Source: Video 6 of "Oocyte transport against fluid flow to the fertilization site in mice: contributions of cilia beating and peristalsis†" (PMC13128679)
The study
The author examines how cilia beating, muscle contractions (peristalsis) and fluid flow in the mouse oviduct relate to movement of the cumulus-oocyte complex, using drugs that target cilia or muscle.

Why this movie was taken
It is an in vitro test of sodium orthovanadate, an ATPase inhibitor, on oviduct cilia. The upper ampulla of an ICR mouse oviduct was cut out, slit lengthwise and laid in TYH medium at 37°C between slide and coverslip, with the ciliated inner surface facing sideways. It was viewed with a 100× objective; no fluorescent marker is described. In the described experiment, cilia received orthovanadate (100 mM) for 30–60 s, then were washed with TYH medium. Single view. The first frame has no treatment label, and whether it is before treatment is not stated; the last frame reads "2 min after orthovanadate treatment". Both carry "4× speed"; real frame interval and scale are not given.

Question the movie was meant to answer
What is the motion of the cilia along the tissue edge, and does it differ between the parts of the movie?

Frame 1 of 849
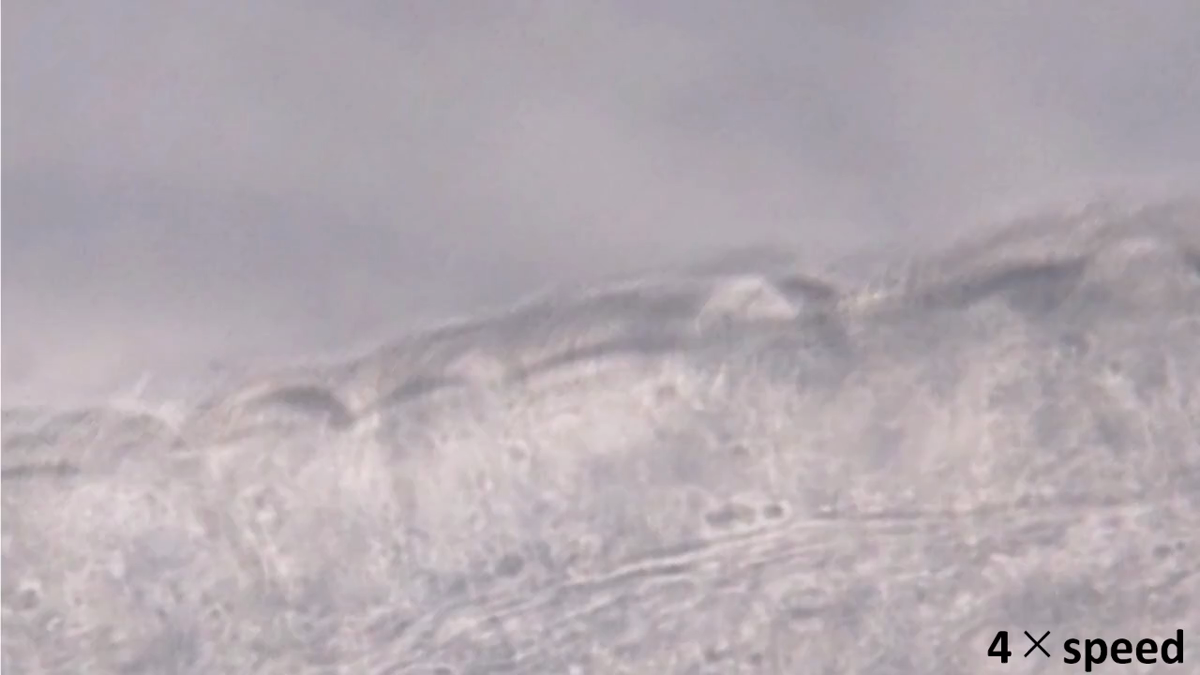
The inner lining of the upper ampulla is a single-layered epithelium of multiciliated and secretory cells, seen here in profile with its apical surface facing the medium that stands in for luminal fluid. The domed apical borders carry a fringe of cilia, dense over some cells and apparently sparse in the notches between them. Deeper in the tissue, long wavy lines probably mark the epithelial base and the underlying connective tissue.

Each motile cilium is normally bent by axonemal dyneins, which hydrolyse ATP to slide neighbouring microtubule doublets. In the oviduct, many cilia beating with a shared polarity push fluid and help carry the cumulus-oocyte complex toward the uterus. Orthovanadate mimics phosphate and traps dynein with ADP after hydrolysis, so it should stop sliding if enough enters the cells. It also blocks other ATPases and phosphatases, so an arrest would not by itself be specific to dynein.

For now, the epithelium looks continuous and its ciliary coat is in place. Individual shafts are mostly unresolved; the smeared fringe would fit beating cilia, but defocus and overlap would look similar, so one still cannot establish motion. This frame has no treatment label, so I would not yet call it an untreated control.

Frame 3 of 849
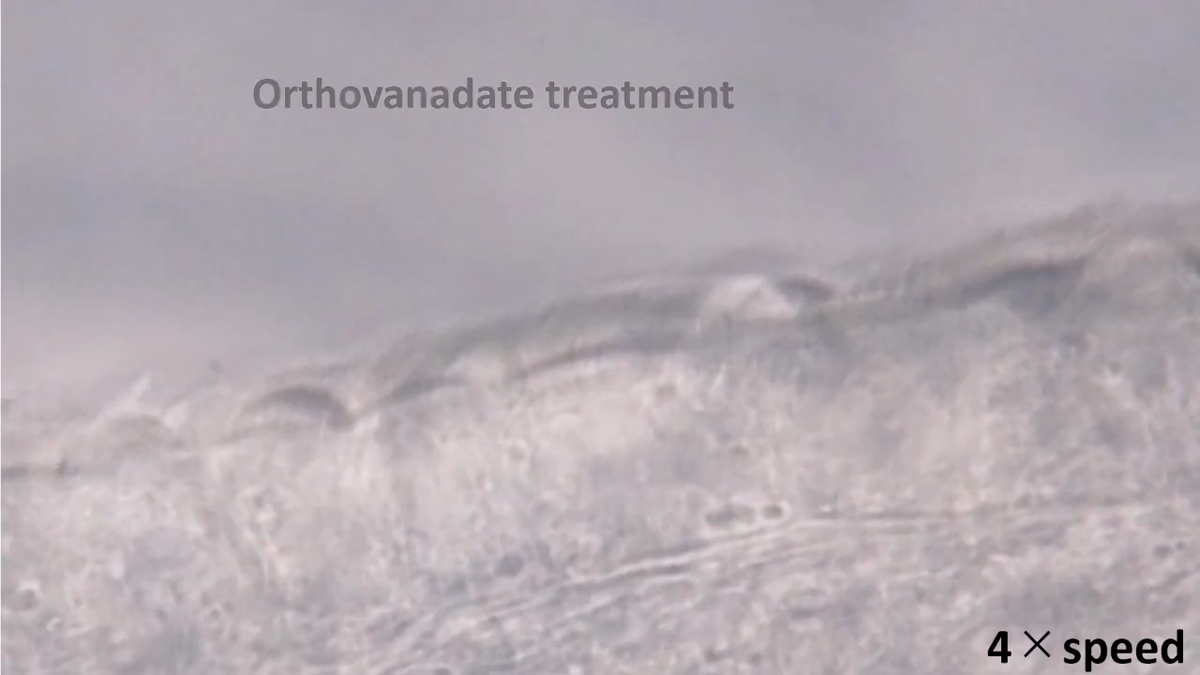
The cilia are moving: over these two frames the fringe changes shape above several neighbouring cells, while the domed apical borders beneath it, the granules and the deeper wavy lines stay in place. Motion confined to the fringe argues against drift or contraction of the whole tissue and makes active beating the likeliest reading. Passive sway in moving medium, or changing blur, could still contribute. If they are beating, axonemal dyneins in these cells are still hydrolysing ATP and sliding doublets.

The fringe changes differently over different cells, which would fit neighbouring groups of cilia being at different phases of the stroke. Two samples cannot give a beat frequency or a stroke direction, because oviduct cilia can complete several beats between widely spaced samples.

The "Orthovanadate treatment" label is now appearing, but it does not say whether the drug has already reached these cells. The motion therefore shows neither resistance to vanadate nor a proven untreated baseline.

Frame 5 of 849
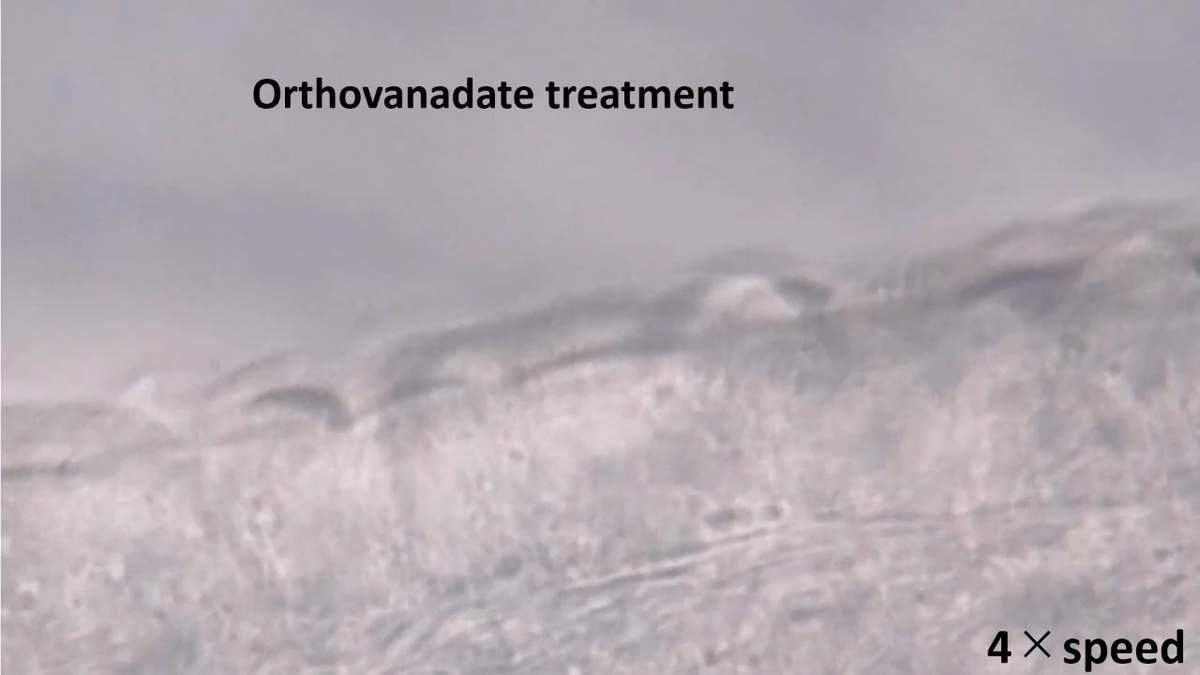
The cilia are still changing posture, and neighbouring tufts are now doing so differently. Above the notch between two domed cells, the fringe had run almost continuously from one to the next; now it has parted, leaving a gap between a separate arch on one side and a steep-edged tuft on the other. Over the cells at the lower end of the epithelium, the fringe has also been reshaped. The apical domes and deeper lines hold their places, so the cell bodies are not contracting or shifting.

Such local differences make uniform sway in the medium less likely and strengthen the case for active beating. Bending probably comes from dyneins on opposite sides of each axoneme pulling in alternation, with fluid coupling adjacent tufts. These frames do not establish a travelling metachronal wave or a stroke direction.

The treatment label is fully shown, but cilia here have not all arrested. Either vanadate has not reached enough dynein, or this segment precedes exposure.

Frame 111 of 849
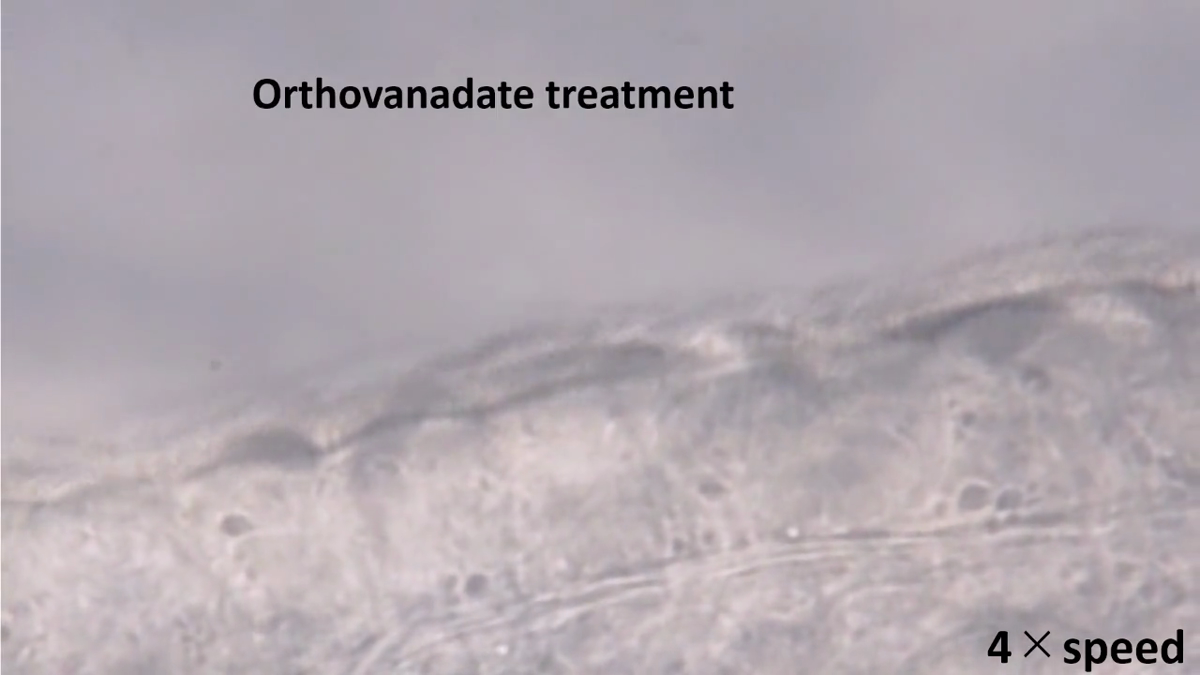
The cilia are still changing posture, so dyneins in at least some of these cells are probably still cycling ATP. A slanted tuft rises beyond its neighbours near the pale apical dome mid-epithelium, then is gone by the end of the interval, while the fringe on either side keeps changing outline. Such brief, local excursions favour active bending over a coat locked in one position. By the last frame the fringe lies as a more even, finely streaked layer along the cells, but one posture cannot show that beating has slowed.

Unlike in the opening frames, the tissue itself now creeps: the apical domes sink gradually, more than the deeper lines do. Settling or a small tilt under the coverslip is the likeliest cause, though slow muscle or tissue relaxation is possible. Rounded bodies inside the epithelium become clearer over the same period, which probably reflects a shifting optical section rather than drug-induced vacuoles. No vanadate arrest is evident yet.

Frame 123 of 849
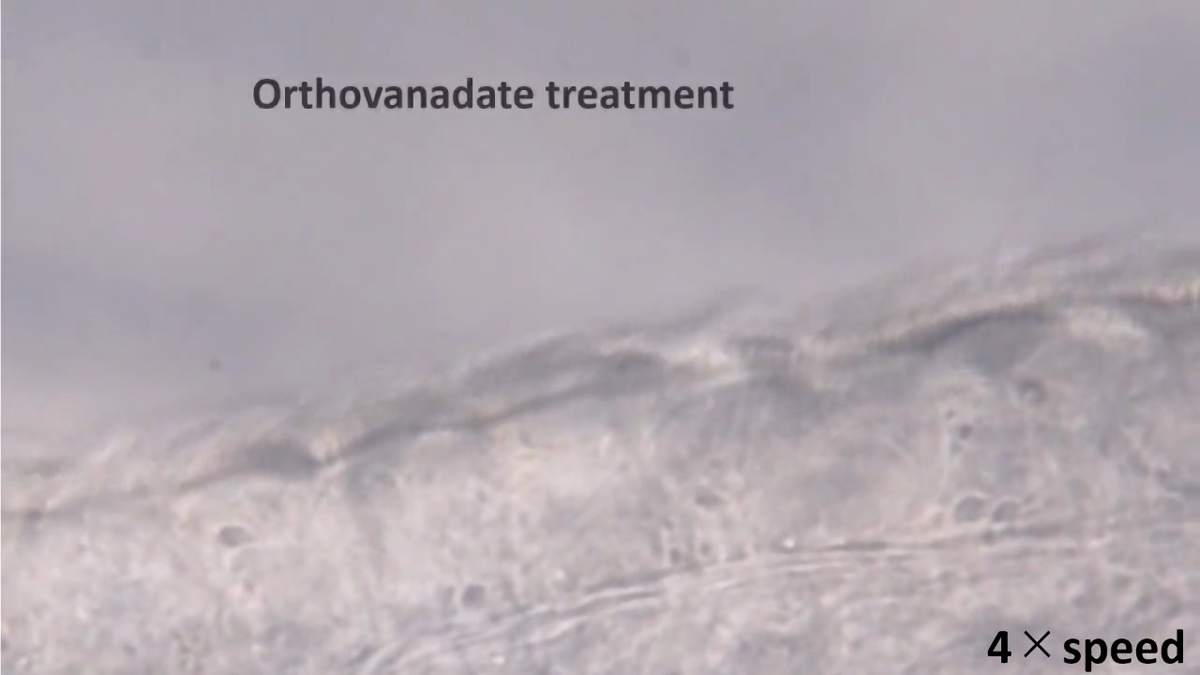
The cilia are still bending, and the even, streaked layer seen at the last time point was only a passing posture. Over the mid-epithelial cells the fringe breaks up, rounds into a mound, then separates into an arch and a slender tuft slanting out beyond it. Cilia over the lower cells also spread into separate oblique tufts. The outline keeps changing between samples with no sign of settling, so dyneins in many of these axonemes are probably still completing their ATP cycles. Many resolved tufts lean toward the upper end of the epithelium, which would fit shared ciliary polarity, but lean alone does not identify the effective stroke.

The tissue sinks slightly further, now with internal bodies and deeper lines moving along with the apical domes. This favours settling or stage drift over local contraction, and such slow displacement cannot explain the fringe's reshaping. The treatment label is fading, but its timing does not establish when vanadate arrives; arrest is still not evident.

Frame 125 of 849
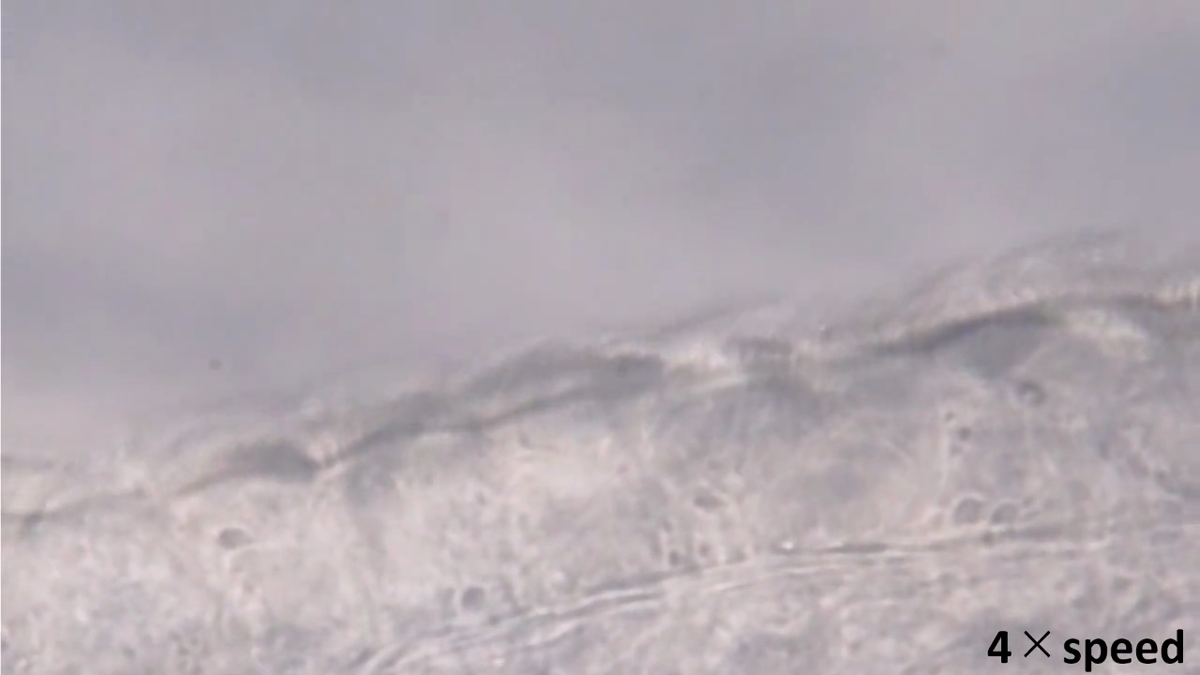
The cilia are still changing posture, but unevenly along the epithelium. Over the lower cells, the separate oblique tufts flatten into fine, low arcs, and toward the upper end the ciliary tips form a clearer, longer arch. The mid-epithelial mound and the slender tuft beyond it change much less. The apical domes, internal bodies and deeper lines barely move, so tissue drift does not account for the reshaping. Dyneins in at least some axonemes are therefore probably still cycling ATP.

The steadier middle could be the first cilia to slow, but over so short an interval it fits equally well with cilia sampled at similar points in their strokes. Only a posture held through many later samples would support vanadate arrest. The treatment label has now gone, which marks neither the drug's arrival nor its washout.

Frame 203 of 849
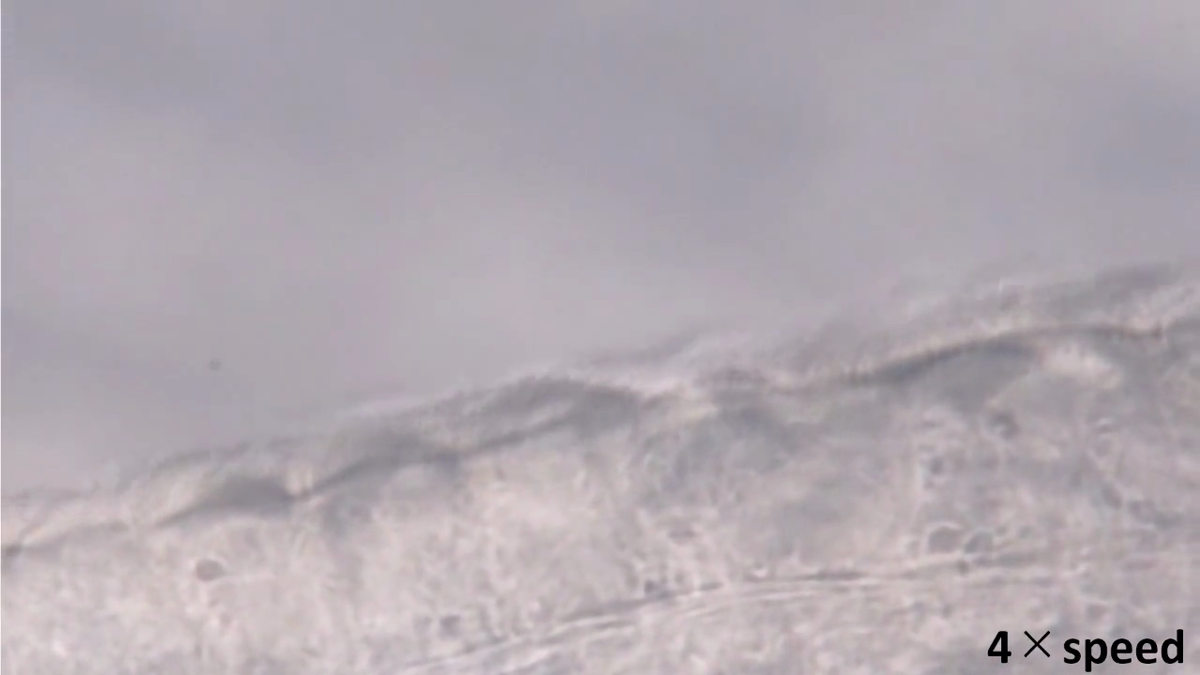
The cilia are still bending along the whole visible epithelium, so vanadate has probably not trapped enough axonemal dynein to stop the beat here. The middle cells, which I had suggested might be slowing first, do not hold their posture: their cilia form a long arch, draw in to a rounded mound, stretch into slanting parallel streaks, split into separate tufts, then join into a more continuous coat. At the upper end the tips also alternate between smooth streaks and ragged, raised tufts. This return to varied shapes fits repeated strokes sampled at arbitrary phases, and weakens the idea of a local arrest. Whether frequency or amplitude has fallen cannot be judged from samples this sparse.

Domes, internal bodies and deeper lines creep together, mostly downward and slightly toward the lower end, with little change in their spacing. That favours drift or settling of the whole piece over muscle contraction, and the epithelium shows no obvious rounding or shedding.

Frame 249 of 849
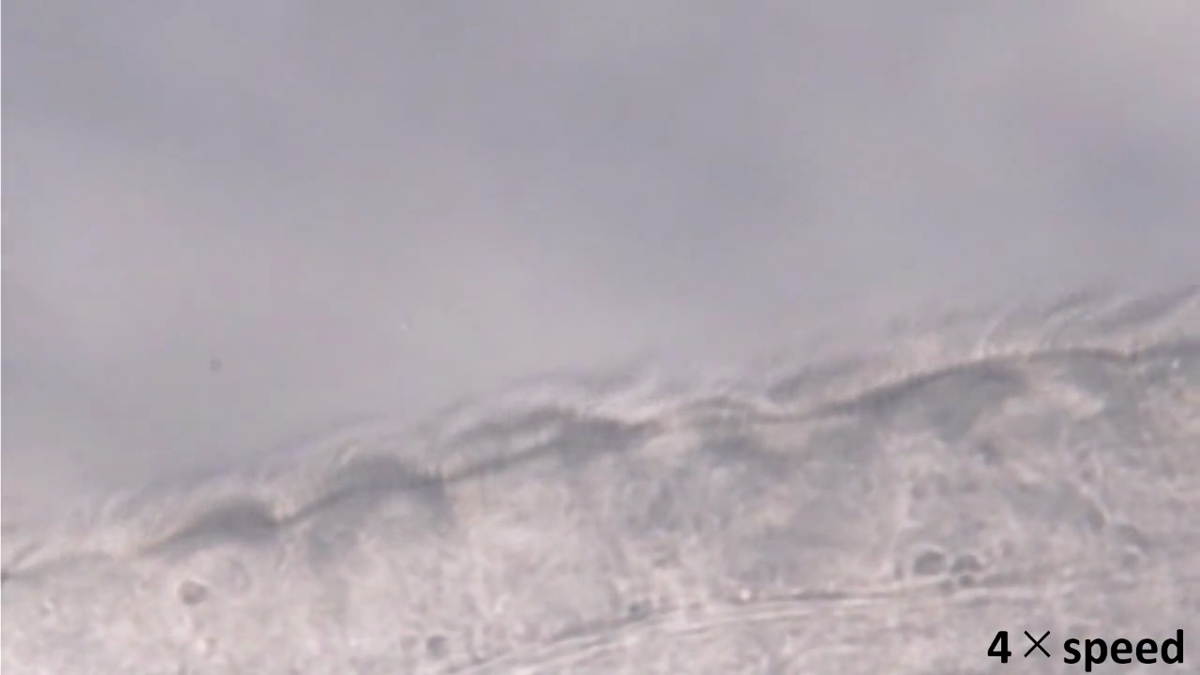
The cilia are still beating by every sign available here, with bases that hold station while the distal shafts bend. Over the middle cells a long, slanting spray of tips extends toward the upper end, drops into a flatter layer, breaks into a steep-sided tuft, and ends as a low rounded cap. Just above the apical border, near the notch below these cells, fine upright striations persist from sample to sample. They are probably the proximal shafts, held by basal bodies in the apical cortex, so dynein-driven sliding would be converted into bending further out.

At the upper end the smooth band resolves into separate curved shafts. That would fit a slower part of the stroke or better focus, and is not by itself evidence of slowing. No posture persists as a vanadate-trapped axoneme would require.

The tissue keeps creeping toward its deep side and slightly toward the lower end, internal bodies included, which again favours settling or drift over contraction.

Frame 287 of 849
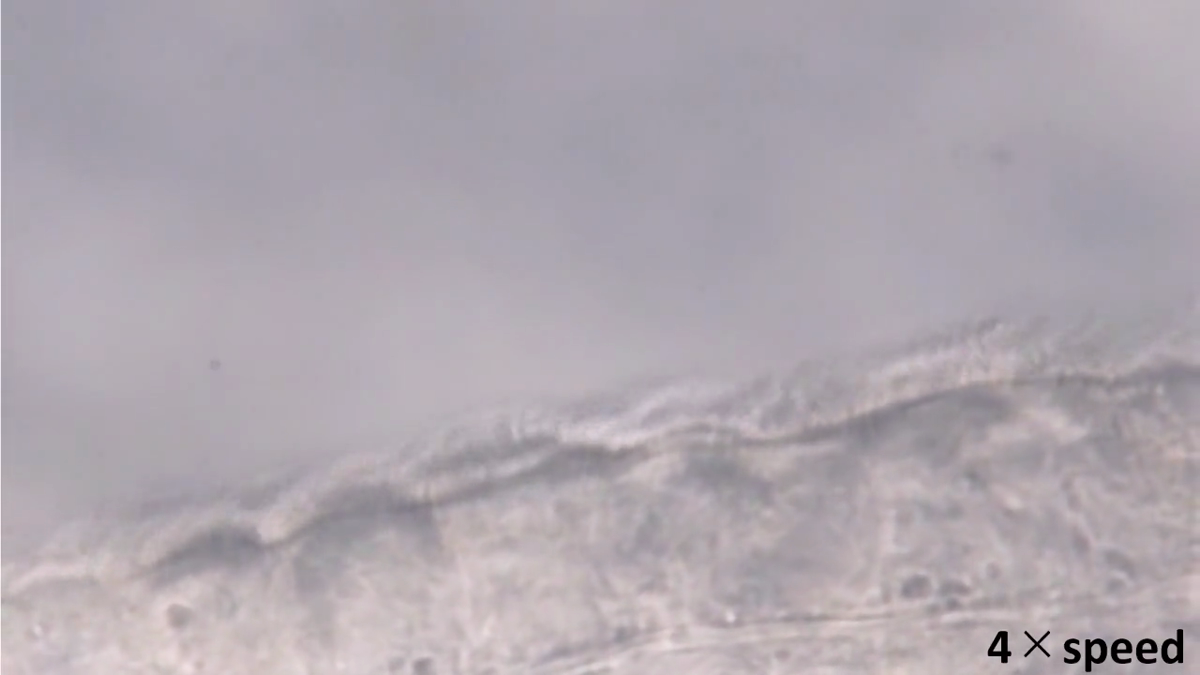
The cilia keep bending, and there is now a first hint that they are also moving fluid. Small out-of-focus particles that turn up in the medium lie successively farther toward the upper end of the epithelium, while a fixed speck on the optics or glass stays put. If these are the same particles from sample to sample, the medium is flowing in the direction many tufts lean, which would fit a shared effective stroke. Convection or flow under the coverslip could do the same.

Over the middle cells, the ciliary coat swells into a long mound, draws into a cap, slants into a tuft, then broadens again and ends with ragged, upright tips. Proximal shafts beside the notch reappear at the same place on the apical border, as expected of shafts held by basal bodies. The clearer tips at the end could reflect focus or stroke phase as well as slowing; vanadate arrest is still not evident.

The apical border and internal bodies continue to sink together, again favouring drift over contraction.

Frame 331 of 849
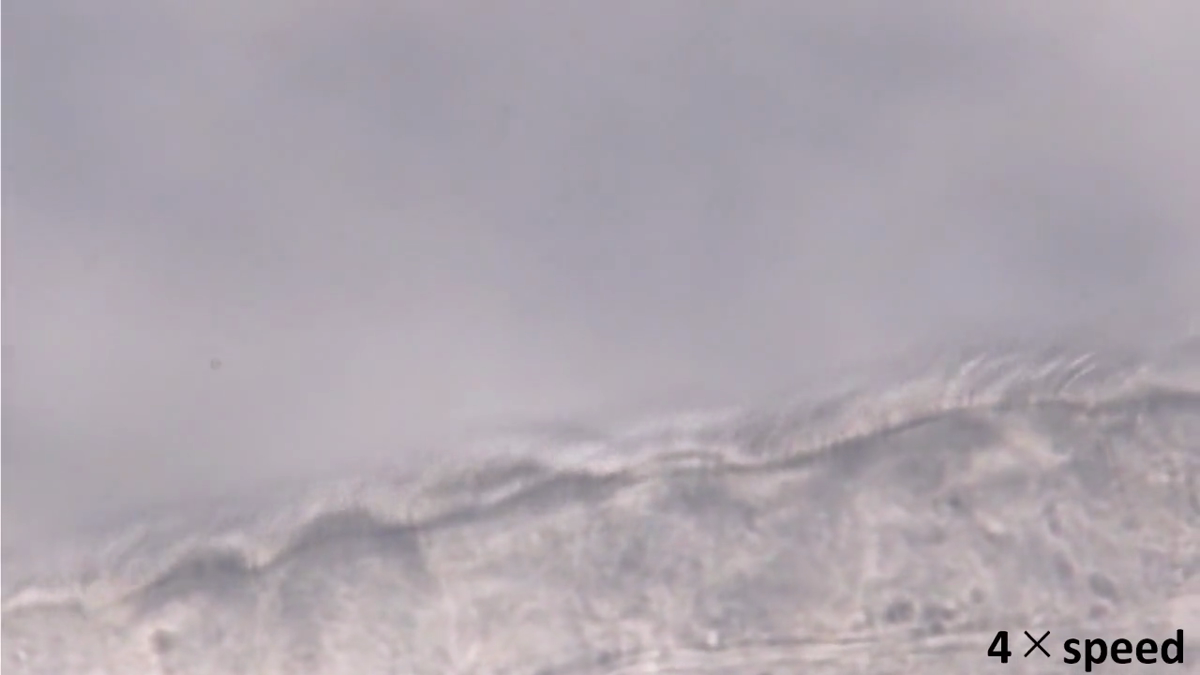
The cilia are still bending, and those at the upper end now show how closely neighbours can share a posture. Their ragged upright tips pass through blurred and raised tufts, then resolve into a row of separate, similarly curved shafts leaning toward that end. Such alignment would fit a common basal body orientation and locally similar stroke phases, with fluid coupling as a likely contributor. Because similar curved shafts appeared earlier and then gave way to other shapes, this is probably a recurring posture rather than vanadate locking the axonemes, though slowing remains possible.

Over the middle cells, the cilia go from a ragged coat to a smooth mound, a long slanting sheet, short tufts and finally a lower layer, while the upright striations beside the notch hold their place on the apical border. The suggested fluid flow gains support early in this stretch: a dark particle continues in even steps toward the upper end, slanting away from the epithelium until it leaves the field. That is the direction the tufts lean, so ciliary pumping is a good candidate, with convection still possible. Apical borders and internal bodies sink together, again favouring drift over contraction.

